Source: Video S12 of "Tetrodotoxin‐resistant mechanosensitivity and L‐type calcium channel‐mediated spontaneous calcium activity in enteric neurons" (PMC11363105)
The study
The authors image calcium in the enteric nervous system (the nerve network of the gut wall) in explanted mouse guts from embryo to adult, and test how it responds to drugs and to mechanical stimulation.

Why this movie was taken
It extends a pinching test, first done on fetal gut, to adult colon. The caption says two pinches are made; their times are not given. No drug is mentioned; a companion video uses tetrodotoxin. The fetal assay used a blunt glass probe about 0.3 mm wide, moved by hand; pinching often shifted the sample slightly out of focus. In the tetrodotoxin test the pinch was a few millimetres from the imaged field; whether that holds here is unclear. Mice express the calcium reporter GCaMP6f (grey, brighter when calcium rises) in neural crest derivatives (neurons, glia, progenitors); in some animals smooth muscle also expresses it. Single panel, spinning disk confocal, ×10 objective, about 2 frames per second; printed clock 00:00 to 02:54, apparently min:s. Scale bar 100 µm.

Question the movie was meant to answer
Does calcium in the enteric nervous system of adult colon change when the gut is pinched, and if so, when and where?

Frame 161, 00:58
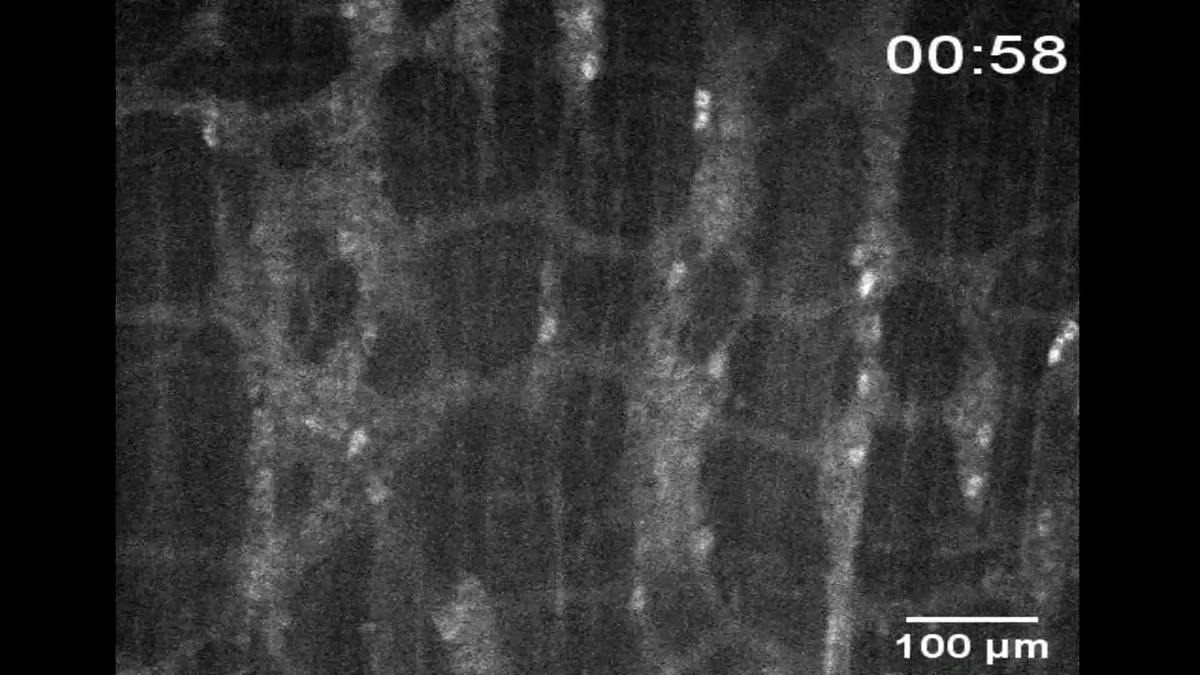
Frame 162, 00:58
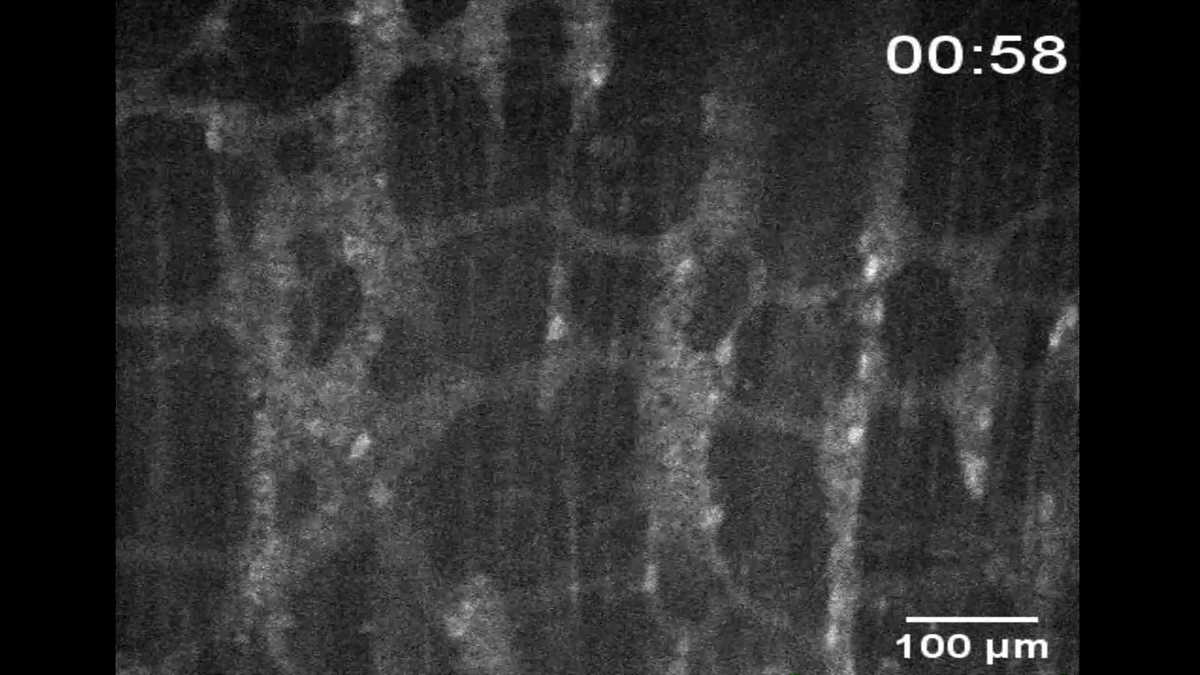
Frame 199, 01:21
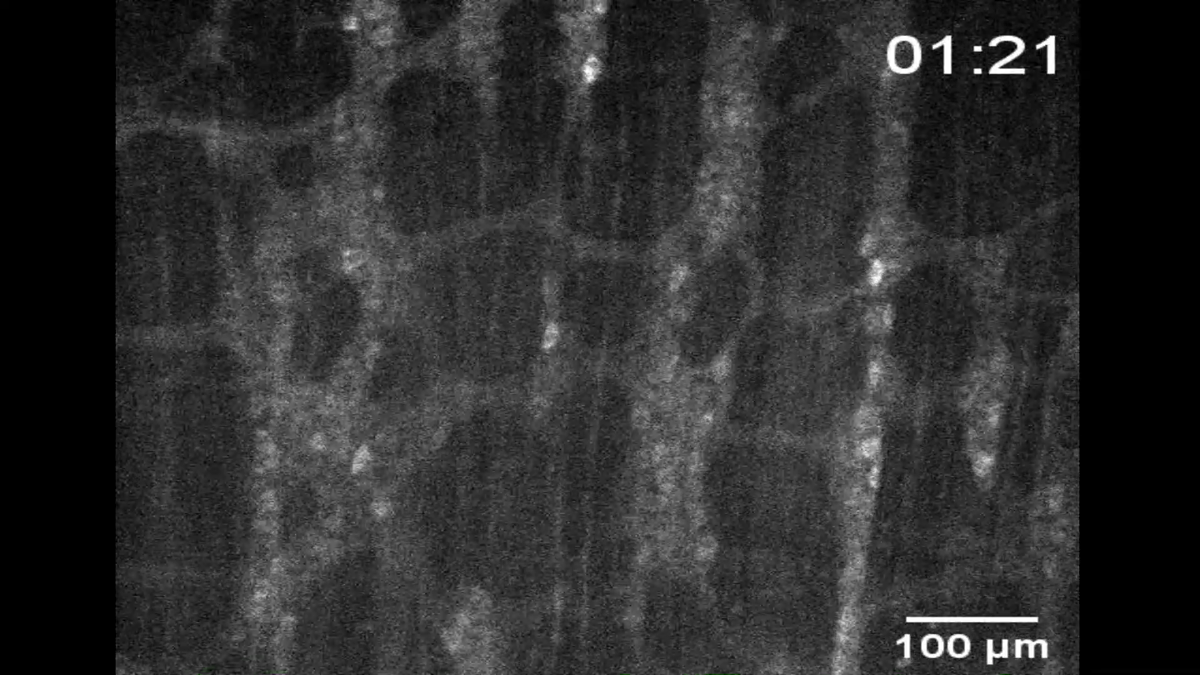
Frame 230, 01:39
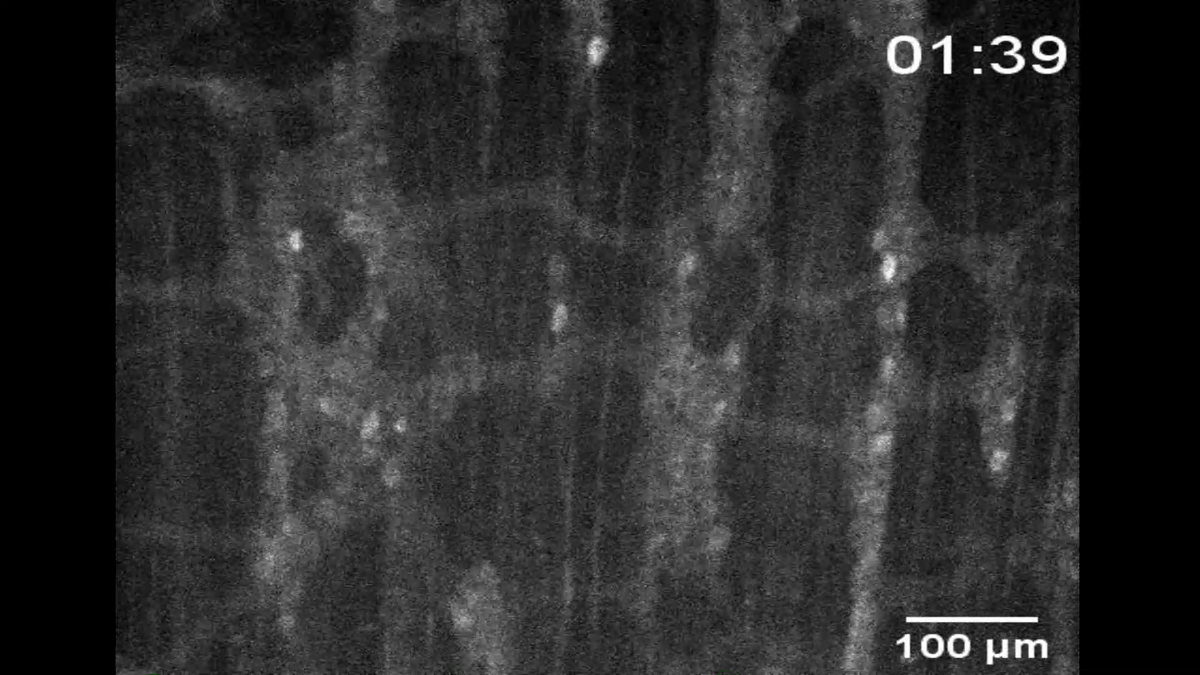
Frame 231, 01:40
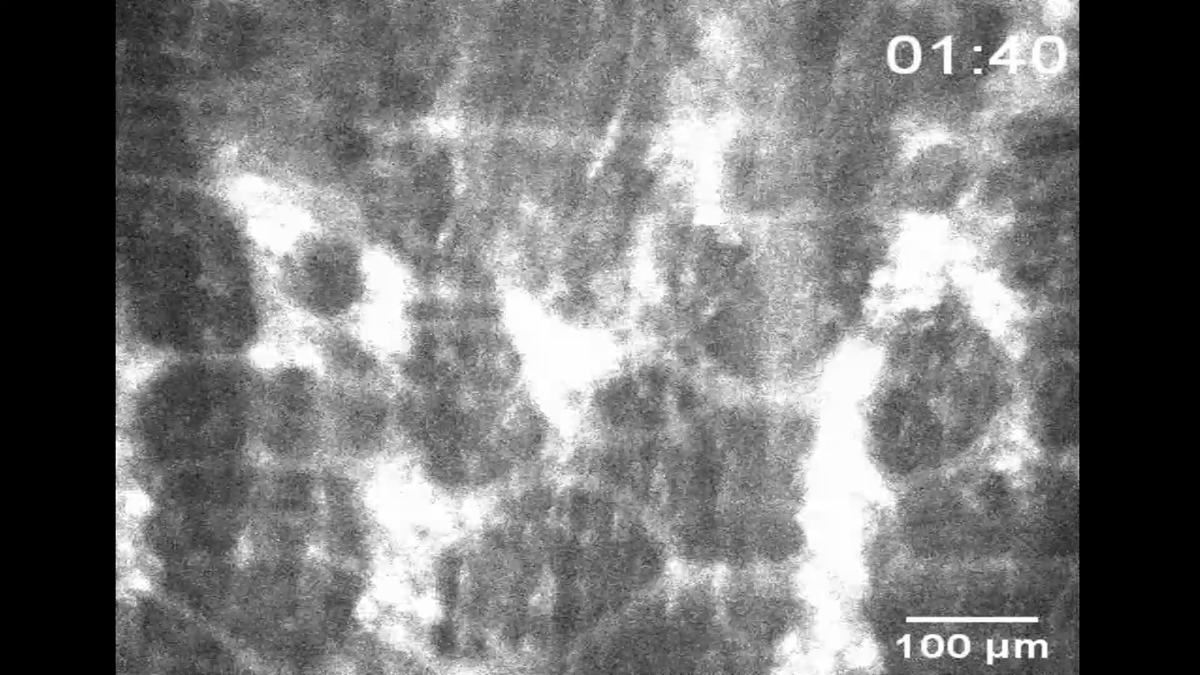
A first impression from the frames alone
Diffuse glow appears in the shortening region at or just before three local contractions. Seen: at 00:58 the lower central ganglion turns hazy and bright about half a second before it shortens; at 02:29 the ganglion below the small hole and nearby mesh glow diffusely during shortening; at 02:44 the upper bridge and flanking ganglion glow while blurred. The notes explain these one by one, mainly by defocus. Taken together, the glow recurs where the wall shortens. Established: a confocal usually loses signal when one thin layer leaves focus, and smooth muscle contracts on a calcium rise; some of these mice express the reporter in muscle. Inference: part of the glow may be calcium in circular muscle, or motor-fibre activity, starting with the contraction. Compaction, or a brighter layer moving into focus, remains possible. If it is calcium, the movie would hold a local record of the muscle's output as well as the plexus.

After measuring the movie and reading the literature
Brief glow peaks before gut wall shortens
In one film of an adult mouse colon, all six local twitches measured came with a brief glow that peaked before the shortening did, often as stripes along the shortening direction, most likely (but untested) calcium in muscle that also carries the reporter.

What cannot be settled comes first. This is one movie of one animal, without a muscle marker, second colour or blocker, and none of the other colon movies opened contains a comparable contraction. The cell type is therefore inferred.

What is seen: in the frames that could be registered there are six local shortenings, all after the first pinch, and six of six are paired with a glow that peaks before shortening peaks. The first reader had listed three. Mean gain is 8-16%, against a quiet maximum of 3.5%. A clean lead at onset is narrower: at frames 275 and 311 the columns are 16% and 12% brighter with shortening still zero, and 338 is nearly as clean. In the other three, shortening has begun by the time the glow peaks.

In four of six events the glow is striped rather than diffuse: bands 11-19 um wide along the shortening axis, crossing ganglia and meshes. Similar profiles return at 264, 275 and 311, though bright ganglion columns contribute. Pixels differing twofold in resting brightness gain equally in one event and up to 1.5 times as much in another, so the light is mostly added, with some scaling. Sharpness held in the five events scored.

Compaction cannot explain glow before strain at 275 and 311. Focus is harder to dismiss everywhere, since tissue had moved 3-18 um at onset, most at 200. Still, recurring narrow stripes with little blur fit calcium in circular muscle bundles best (inference, about 70%). Motor-nerve or glial bundles are the serious rival (18%).

Several measurements go against a tidy story. At 338 the brightest column is not the one that shortens most. Stripe profiles in the upper and lower halves do not correlate. And the sustained bridge glow after 02:44 rises by the same percentage in ganglion and mesh and fades with compaction; that part of the finding is better read as compaction, focus or shading.

The paper says muscle can carry the reporter in about a fifth of embryos and that fetal pinch contraction is synchronous with the plexus rise. Figure 5a marks only plexus cells in this movie. Nearest opened work, PMC11458798, already shows circumferential muscle calcium waves accompanied by contraction in embryonic mouse gut. What remains is an adult example with a measured lead: a known kind of event, useful mainly as a caution that light from outside the plexus may overlie ganglia when contractions are present.

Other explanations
(1) Motor-nerve or glial bundles in circular muscle (about 18%). FOR: intended reporter cells, same direction, expected to fire before contraction. AGAINST: fine stripes do not track resting mesh lines (event means -0.08 to 0.24, though single strips reach 0.45; 264 rests on 2 strips); 11-19 um wide. Not excluded.
(2) Focus shift bringing in a brighter layer (about 8%). FOR: tissue shifts 3-18 um at onset; upper ganglia clearly dim at 162-163 and 201-203; strongest rival at 200. AGAINST: sharpness held in the 5 events scored; zero strain at 275 and 311; narrow stripes.
(3) Compaction as cause of onset (about 3%): should track strain and scale with brightness. Refuted at 275 and 311; could contribute at 161, 200, 264. It, focus or field shading better explains the arch glow at 339-343.
(4) Ganglionic neuropil calcium alone (about 1%): meshes brighten too.
(5) Lamp flicker or display scaling: excluded, only some columns change.

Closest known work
Nearest opened: PMC11458798 (passages). Same: GCaMP6f calcium waves outline circumferential muscle cells in mouse gut, spread fast around the circumference and are accompanied by contraction. Differs: embryonic, muscle is the subject, no ENS view; the passages returned gave no calcium-to-strain lag. What is left as new: only an adult-colon example, with a measured lead, in a movie made for plexus calcium.
PMC11363105 (source, passages): muscle GCaMP in some embryos, synchronous fetal contraction; no measured flash or lead.
Abstract only: PMC8355373, colon muscle recording with video, no muscle calcium image; PMC3168483, gut muscle spikes bring in calcium that may trigger contraction; PMC6169741, arterial muscle calcium waves and constriction.

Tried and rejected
Pooled cross-correlation: third segment has glow leading shortening by 2 frames (r 0.56); the second is weak (r 0.14 at +1 frame) and the first, which has no events, peaks with glow lagging by 1 frame (r 0.42); both are dominated by drift or focus loss, so event-wise numbers were used. Top-bottom stripe correlation about zero; no support. Weak negative control: 9 quiet column-frames with shortening >0.02 (frames 69-71, 224-225) show at most 2.6% glow, but with smaller, slower strain; there is no equal-strain movement without contraction to test against. Pinch frames were too displaced to score. Other colon movies gave no test event.

